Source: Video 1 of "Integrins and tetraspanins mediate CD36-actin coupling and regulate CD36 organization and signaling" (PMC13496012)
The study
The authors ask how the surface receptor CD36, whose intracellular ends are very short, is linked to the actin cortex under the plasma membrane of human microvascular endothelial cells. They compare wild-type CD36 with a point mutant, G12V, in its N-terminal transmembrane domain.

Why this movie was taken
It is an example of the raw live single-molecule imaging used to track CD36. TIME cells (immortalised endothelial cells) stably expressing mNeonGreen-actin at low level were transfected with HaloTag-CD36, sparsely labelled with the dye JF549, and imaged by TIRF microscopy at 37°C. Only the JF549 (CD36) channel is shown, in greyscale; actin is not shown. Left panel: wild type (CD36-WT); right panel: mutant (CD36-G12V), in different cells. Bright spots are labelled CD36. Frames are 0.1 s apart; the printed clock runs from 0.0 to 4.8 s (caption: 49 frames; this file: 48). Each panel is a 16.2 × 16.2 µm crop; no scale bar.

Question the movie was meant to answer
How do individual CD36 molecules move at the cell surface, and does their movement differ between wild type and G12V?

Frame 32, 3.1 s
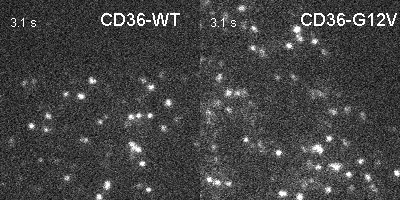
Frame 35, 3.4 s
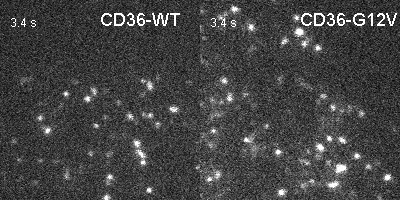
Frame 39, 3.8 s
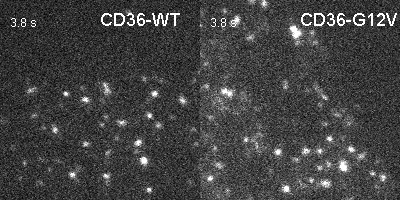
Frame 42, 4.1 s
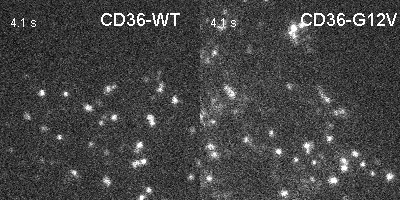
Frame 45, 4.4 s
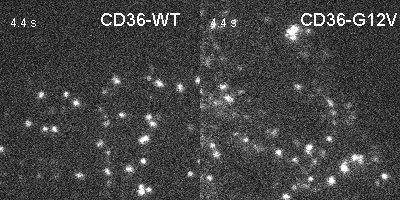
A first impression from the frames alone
Separate G12V receptors give way to one bright, loose group that forms, opens and closes again. Seen: two G12V receptors merge at about 3.2 s (frame 33). The spot then grows to roughly four to five times the signal of a single held spot (measured in the notes). It opens into at least three spots at 4.0 s, draws together by 4.2 s, loosens at 4.5-4.6 s and is compact at 4.8 s. Almost every other contact in the movie lasts 0.1-0.4 s. Inference: members that move inside a small area but do not leave fit a shared trap, such as a corral closing, a pit or a membrane fold, better than a rigid oligomer or a single vesicle. Clustering without ligand matters because CD36 clustering is known to start Src-family kinase signalling. One mutant cell cannot link it to G12V.

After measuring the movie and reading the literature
Mutant receptors gather at one cell-edge spot
Once, in the single mutant cell shown, several CD36 receptor spots near the cell edge drew together within about two seconds into one loose group that opened and closed again; this single event cannot show that it is more than chance or that the mutation causes it.

CD36 is a surface receptor whose signalling depends on gathering, so a moment when separate receptors collect without added ligand is worth checking. Such a moment is really there, once, in the one G12V cell shown. Spots scattered near the upper cell margin come together: two have merged by 3.2 s, a third joins by about 3.7 s, the group opens into three spots at 4.0 s, closes, loosens and is compact again in the last frame. At its brightest it carries about 4.6-4.9 times the median isolated spot, an underestimate because pixels clip.

The cause is not settled, and the main test is only partly in favour. I simulated freely diffusing spots. Across a whole panel of this density, a group this bright and lasting this long appears by chance in about 15-17% of runs; in a patch with only eight spots, in about 2%. Chance is therefore not excluded. No membrane, clathrin or caveolin marker exists in these files to test for a trap.

What favours a trap is that light is moved, not added. In a box around the event the total stays roughly level, while the share at the group rises from about 22% to about 52%. The spread of the patch falls from about 2 µm to under 1 µm, though it had also varied earlier in the movie. Simulated patches did not shrink this far in 600 runs, but that comparison was chosen after seeing the event and uses a simplified closed box. These points argue against a vesicle arriving or membrane approaching the glass. Video 3, a separate encoding of the same recording, shows part of the same object. The margin is about 1 µm away; actin shows it retracting above the group but stable below it over 50 s, so edge shape could contribute.

The link to the mutation is unsupported. Wild type shows a smaller group, up to 3.4 times a single spot and lasting 1.5 s, and there is one cell of each kind.

The source paper reports that G12V molecules are more often confined, in larger and weaker zones not tied to dense actin, and suggests other membrane domains. The event fits that picture, but no gathering events were reported in the sections I read, and no figure images were available. Transient trapping over seconds is known for CD9, and edge-biased, actin-dependent clustering for Siglec-1. This is best called a new case of a known kind, seen once. Counting such events in many cells, with membrane and actin markers, would settle it.

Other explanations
1. Chance crossing of diffusing molecules, about 35%. For: simulated Brownian spots at panel densities give >=12 frames at >=3.5x in 15-17% of G12V-like and 8-13% of WT-like panels, and a 5.1x peak in 15-19% of G12V-like panels; an earlier, cruder null with 60 spots gave 14-24%. Against: in the arm alone (8 spots) the run occurs in 1.5-2% and the 5.1x peak in 1-2%, and the arm contraction is not reproduced. Not excluded.
2. Edge retraction or narrowing of the membrane patch, or a fold, about 12%. For: actin places the group about 1 µm inside the margin; the edge in rows 2-14 moves inward from x=296 to 272-280 over 50 s. Against: the edge in rows 36-46 stays at x=315-320, and total CD36 signal in the box does not rise. The place of Video 1 within those 50 s is not given, and the printed label overlaps the actin pixels at the group.
3. Rigid oligomer or coated pit, about 5%. Against the oligomer: it opens into three spots. A pit is smaller than the ~1 µm opening, though one could sit at its centre.
4. Vesicle or approach to the glass, about 3%. Against: individual spots are seen joining and summed local signal is level.
5. Display or compression artefact, <1%. Video 3, a separate encoding, shows the same bright object.

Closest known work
Nearest: PMC13496012 (source, opened): same cells and probe; G12V confinement as single-tracklet statistics. Left as new: one visible multi-molecule gathering, not described in the parts read.
PMC4036545 (opened): review of CD9/CD81 single-molecule tracking; CD9 is transiently trapped in tetraspanin-enriched areas and escapes after a time in the second range. Same kind of trap and time scale; different protein and cell, and G12V weakens CD9 binding, so this trap is not an obvious cause here.
PMC10065798 (opened): Siglec-1 clusters by actin-dependent confinement, preferentially near cell edges, without a known actin-binding motif. Same principle; different receptor and cell, static STED plus tracking.
PMC6570657 (opened): rhodopsin forms transient meso-scale clusters that keep forming and vanishing. Same kind of behaviour; different receptor and membrane.
Githaka 2016 and Jaqaman 2011, cited by the source for actin-dependent CD36 clustering, were not returned by searches 30 and 31 and were not opened, so prior description of such an event for CD36 is not excluded.

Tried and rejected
Vesicle arrival or out-of-plane brightening: rejected as main cause because local signal is level. Display or focus artefact: rejected. Actin intensity at the group: not usable, because the printed label overlaps those pixels. Edge retraction as sole cause: not supported, since the edge just below the group is stable. A first null used a hard aperture edge and a check returned no output; the soft-edged version in a check is the one used. Molecule counting was not attempted because of clipping and a broad single-spot brightness distribution. Specificity to G12V: rejected as unsupported.

